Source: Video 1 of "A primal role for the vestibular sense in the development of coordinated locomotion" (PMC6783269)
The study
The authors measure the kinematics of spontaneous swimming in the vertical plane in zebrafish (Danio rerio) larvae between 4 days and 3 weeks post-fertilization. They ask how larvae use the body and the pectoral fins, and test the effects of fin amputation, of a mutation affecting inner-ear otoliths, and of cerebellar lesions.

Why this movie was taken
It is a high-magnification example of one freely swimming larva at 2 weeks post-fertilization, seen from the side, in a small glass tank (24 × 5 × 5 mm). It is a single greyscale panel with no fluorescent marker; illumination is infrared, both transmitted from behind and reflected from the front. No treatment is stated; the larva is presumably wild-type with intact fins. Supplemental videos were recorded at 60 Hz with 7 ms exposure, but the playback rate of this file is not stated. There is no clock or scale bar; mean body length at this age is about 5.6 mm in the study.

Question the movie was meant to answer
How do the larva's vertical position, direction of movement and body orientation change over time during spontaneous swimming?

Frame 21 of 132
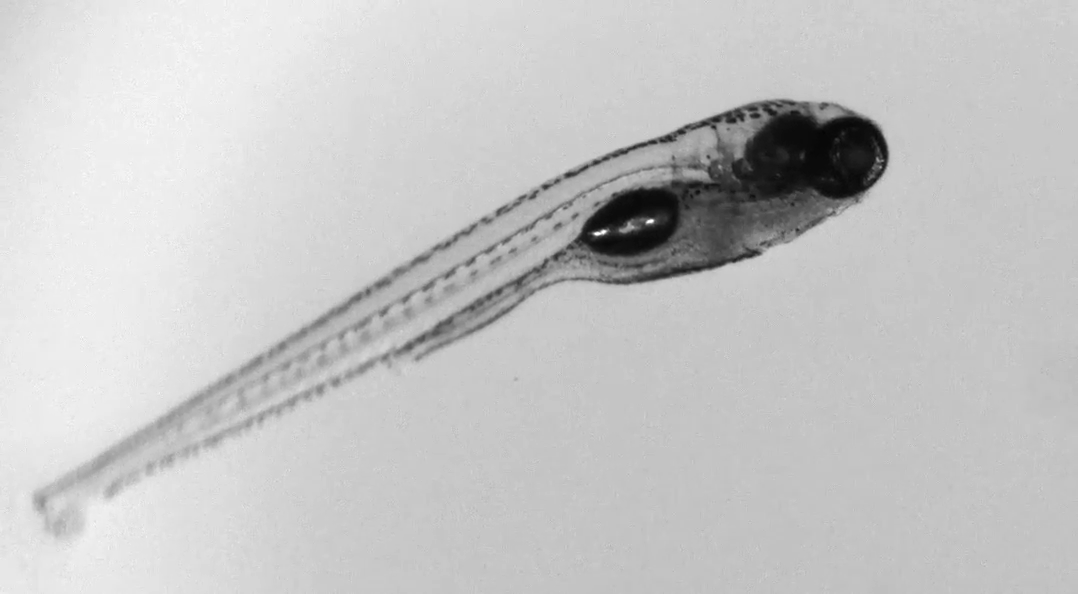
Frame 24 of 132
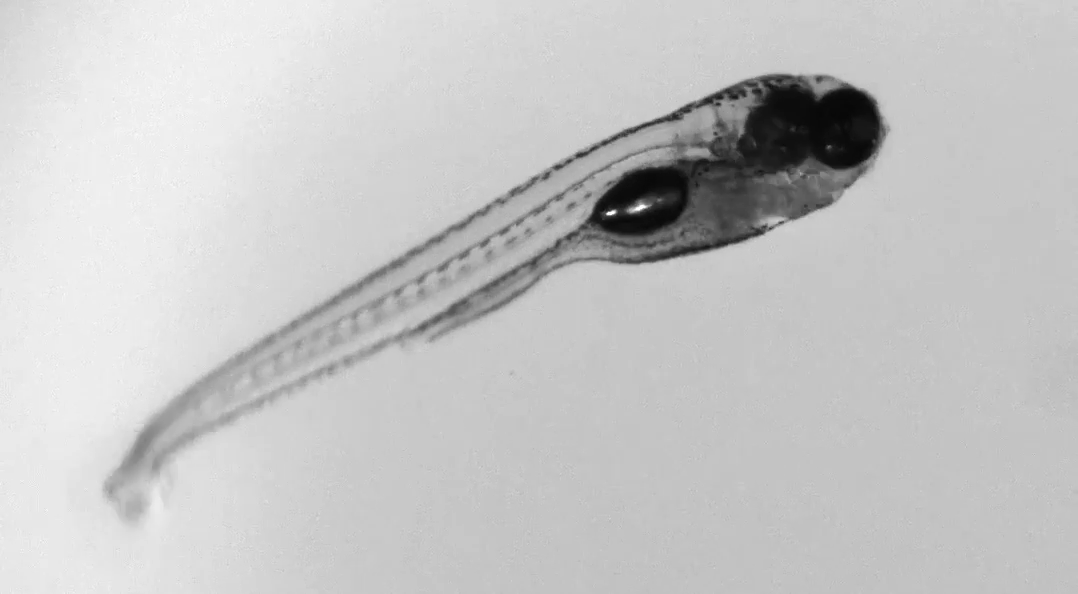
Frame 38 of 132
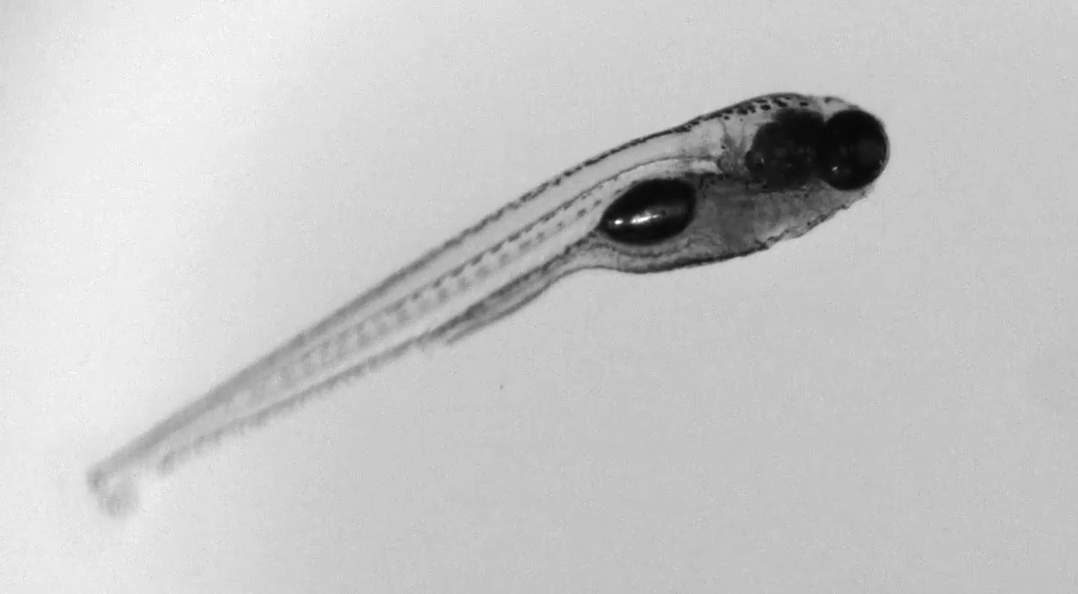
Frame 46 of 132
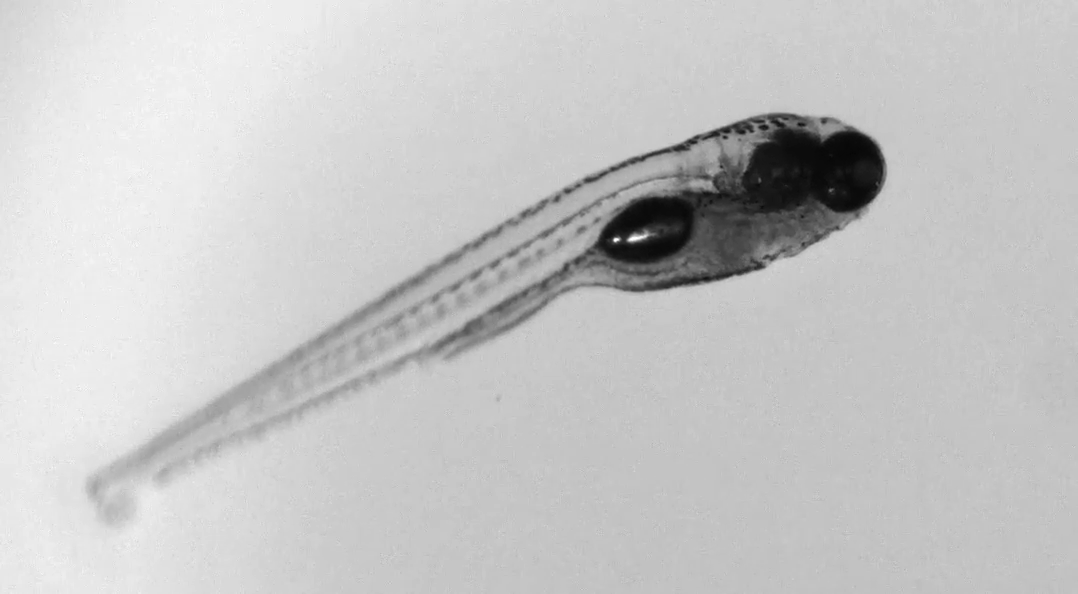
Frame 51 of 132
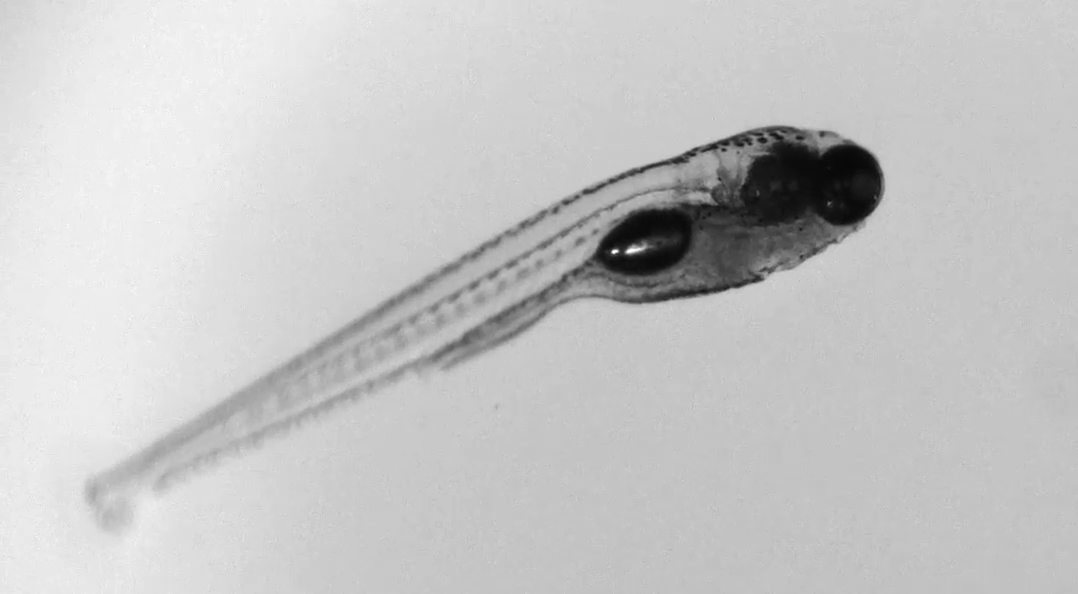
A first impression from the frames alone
Bouts may differ: fin-like, lift-first bouts regain height and pitch; the tail-first bout travels forward without restoring pitch. Seen: the notes and sheets show bouts 2 and 4 lifting the head and swim bladder before the first sharp tail bend (frames 53 to 54; 110 to 111), while bout 3 shows a sharp tail bend at frame 82 before clear height gain. My rough sheet estimates (error about 0.5-1% of body length) give swim-bladder lift of about 3, 5, 3 and 5% for bouts 1-4. The vertical separation of eye and tail tip, which yaw does not change, shifts by about +1, +3, -1 and +1.5%. Bout 3 also has the flattest path, near 40-45 degrees, and leaves pitch no higher. The larger recoveries in bouts 2 and 4 follow the larger preceding losses (about 6 and 4.5%, against about 2.5% before bouts 1 and 3). Inference: the larva may vary the mix of fin lift and tail thrust, and scale it to the tilt or depth just lost, instead of repeating one fixed bout. Otolith feedback is a candidate. Four bouts, 60 Hz sampling and unseen fins make this tentative.

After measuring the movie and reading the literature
Young zebrafish vary lift and tilt between swims
One young zebrafish that slowly sinks between short swims rose by different amounts in four swims, but all four followed the same order (a small backward, upward, nose-up movement, then a forward push), so separate 'fin-first' and 'tail-first' swim types were not supported.

Tests the claim needs but that could not be run: fin timing in the side view (fins unseen), order below one frame, and fin, otolith or cerebellar manipulation. One that could be run, lift against depth just lost, came out against it.

A two-week larva sinks slowly nose-down and climbs in short bouts. The first reader proposed lift-first bouts (2 and 4) and a tail-first bout (3), with the mix scaled to what was just lost.

The lift numbers hold: 3.1, 4.6, 3.1 and 4.65% of body length, with bout 3 flattest at 48 degrees. Pitch depends on the measure. Eye-to-tail-tip height changes by +0.7, +2.2, -0.5 and +0.4%, but the tail stays bent after each bout. Registration without the tip shows a gain in only 1 of 4 bouts, bout 2, whereas head height over the bladder rises in 4 of 4. These measures disagree, so bouts 2 and 4 cannot be called a pitch-restoring class.

The order claim is not supported. In 4 of 4 bouts a small backward, upward step and a nose-up head transient come first, and the fastest forward step follows two or three frames later at similar speed. Bout 3 has a bent tail in its first moving frame, but so does bout 1 (frame 22) and, slightly, bout 2. In the reader's favour, bout 3's first rise is the smallest.

In Video 2 both fins open before the tail visibly bends in 5 of 5 bouts, by one to about three frames. A fin origin of the early step in Video 1 is inferred; early tail bends there mean the two movies do not match exactly.

Lift does not follow preceding sag: r = 0.86 over three glides of Video 1, but -0.31 over four in Video 2 and -0.05 pooled. Pitch gain ranks with pitch loss on one measure (rho = 1) and weakly on the other (0.4), with four bouts.

The paper already reports, over thousands of bouts, that lift and rotation vary and correlate, with nose-up rotation preceding thrust, and that the coupling needs the utricle and is shaped by the cerebellum. PMC12667949 shows nose-up rotation proportional to preceding drift in the dark, and PMC3281131 shows fins before tail in long-latency startles.

What is left is small: fins before tail in spontaneous climbs of one larva, 5 of 5 bouts. Whether this phase sets steepness is untested, and fin lead shows no relation to rise in those five bouts.

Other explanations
1. Distinct lift-first and tail-first bouts. For: frame 82 strong bend and smallest first rise. Against: bout 1 also bends in its first frame; bout 3 shares the opening step and nose-up transient; 0 of 5 bouts of Video 2 are tail-first. About 10%.
2. Lift scaled to depth just lost. For: Video 1 r = 0.86, n = 3 full glides. Against: Video 2 r = -0.31, n = 4; both scaled to their movie mean and pooled, r = -0.05, n = 7. About 10%.
3. Pitch recovery scaled to pitch just lost. For: affine measure ranks perfectly over 4 bouts (rho = 1, 1 in 24 one-sided, first loss cut off); known elsewhere. Against: tip-based measure rho = 0.4; by the affine measure 3 of 4 bouts lose pitch, so there is little recovery to scale. About 40%, not settled by four bouts.
4. Projection and residual bend produce part of the pitch differences. Yaw changes and the tail stays bent. Cannot explain the lift differences. About 45% as a contributor.
5. Frame-phase sampling produces the apparent order difference. All differences in Video 1 are about one frame, 17 ms if the file keeps the 60 Hz rate. About 70% for the order claim.

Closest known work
Nearest for the main point: PMC6783269 (source, opened): the graded mix of fin lift and body rotation, with otolith and cerebellar tests; no analysis of the preceding glide or fin-tail order in what was read.
Nearest for the scaling idea: PMC12667949 (opened, passages): bout rotation correlates with preceding nose-down drift (slope -0.860, R2 0.567) after long intervals in the dark, not in light; compensation needs the utricle. No lift scaling in the passages read.
Nearest for fin-before-tail: PMC3281131 (opened, passages): pectoral fin abduction precedes the tail bend in long-latency C-bends; forward swims had alternating fins.
Also opened in part: PMC9881893: early rotation correlates with attack angle, righting scales with initial posture (slope -0.17), fin lift assists steering rotations and subsequent axial undulation. PMC10849565: sinking larvae change swim rate, posture and lift, at group level. PMC4097112: review; no fin-first climbing in the passages seen.
Left as new: only the both-fin opening before the visible tail bend in spontaneous climbs, 5 of 5 bouts in one larva, not found in the passages read.

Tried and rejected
First segmentation merged bladder and head in most frames; its bladder and trunk-anchor values were dropped and redone. Eye-circle radius jumps at bout 1 (about 38 to 42 px) as the eye's bright rim disappears, so horizontal eye motion was not used. Tail-tip pitch checked against patch registration and found biased. Dorsal-contour bend angle unreliable for onset in bout 1. Lift against sag tested in both movies and not supported. Fin lead as a predictor of rise: no relation in 5 bouts. Tests that could not be run: fin timing in Video 1 (fins not visible), pitch in Video 2 (axial view), onset order below one frame, and amputated, mutant or lesioned fish (no movies).

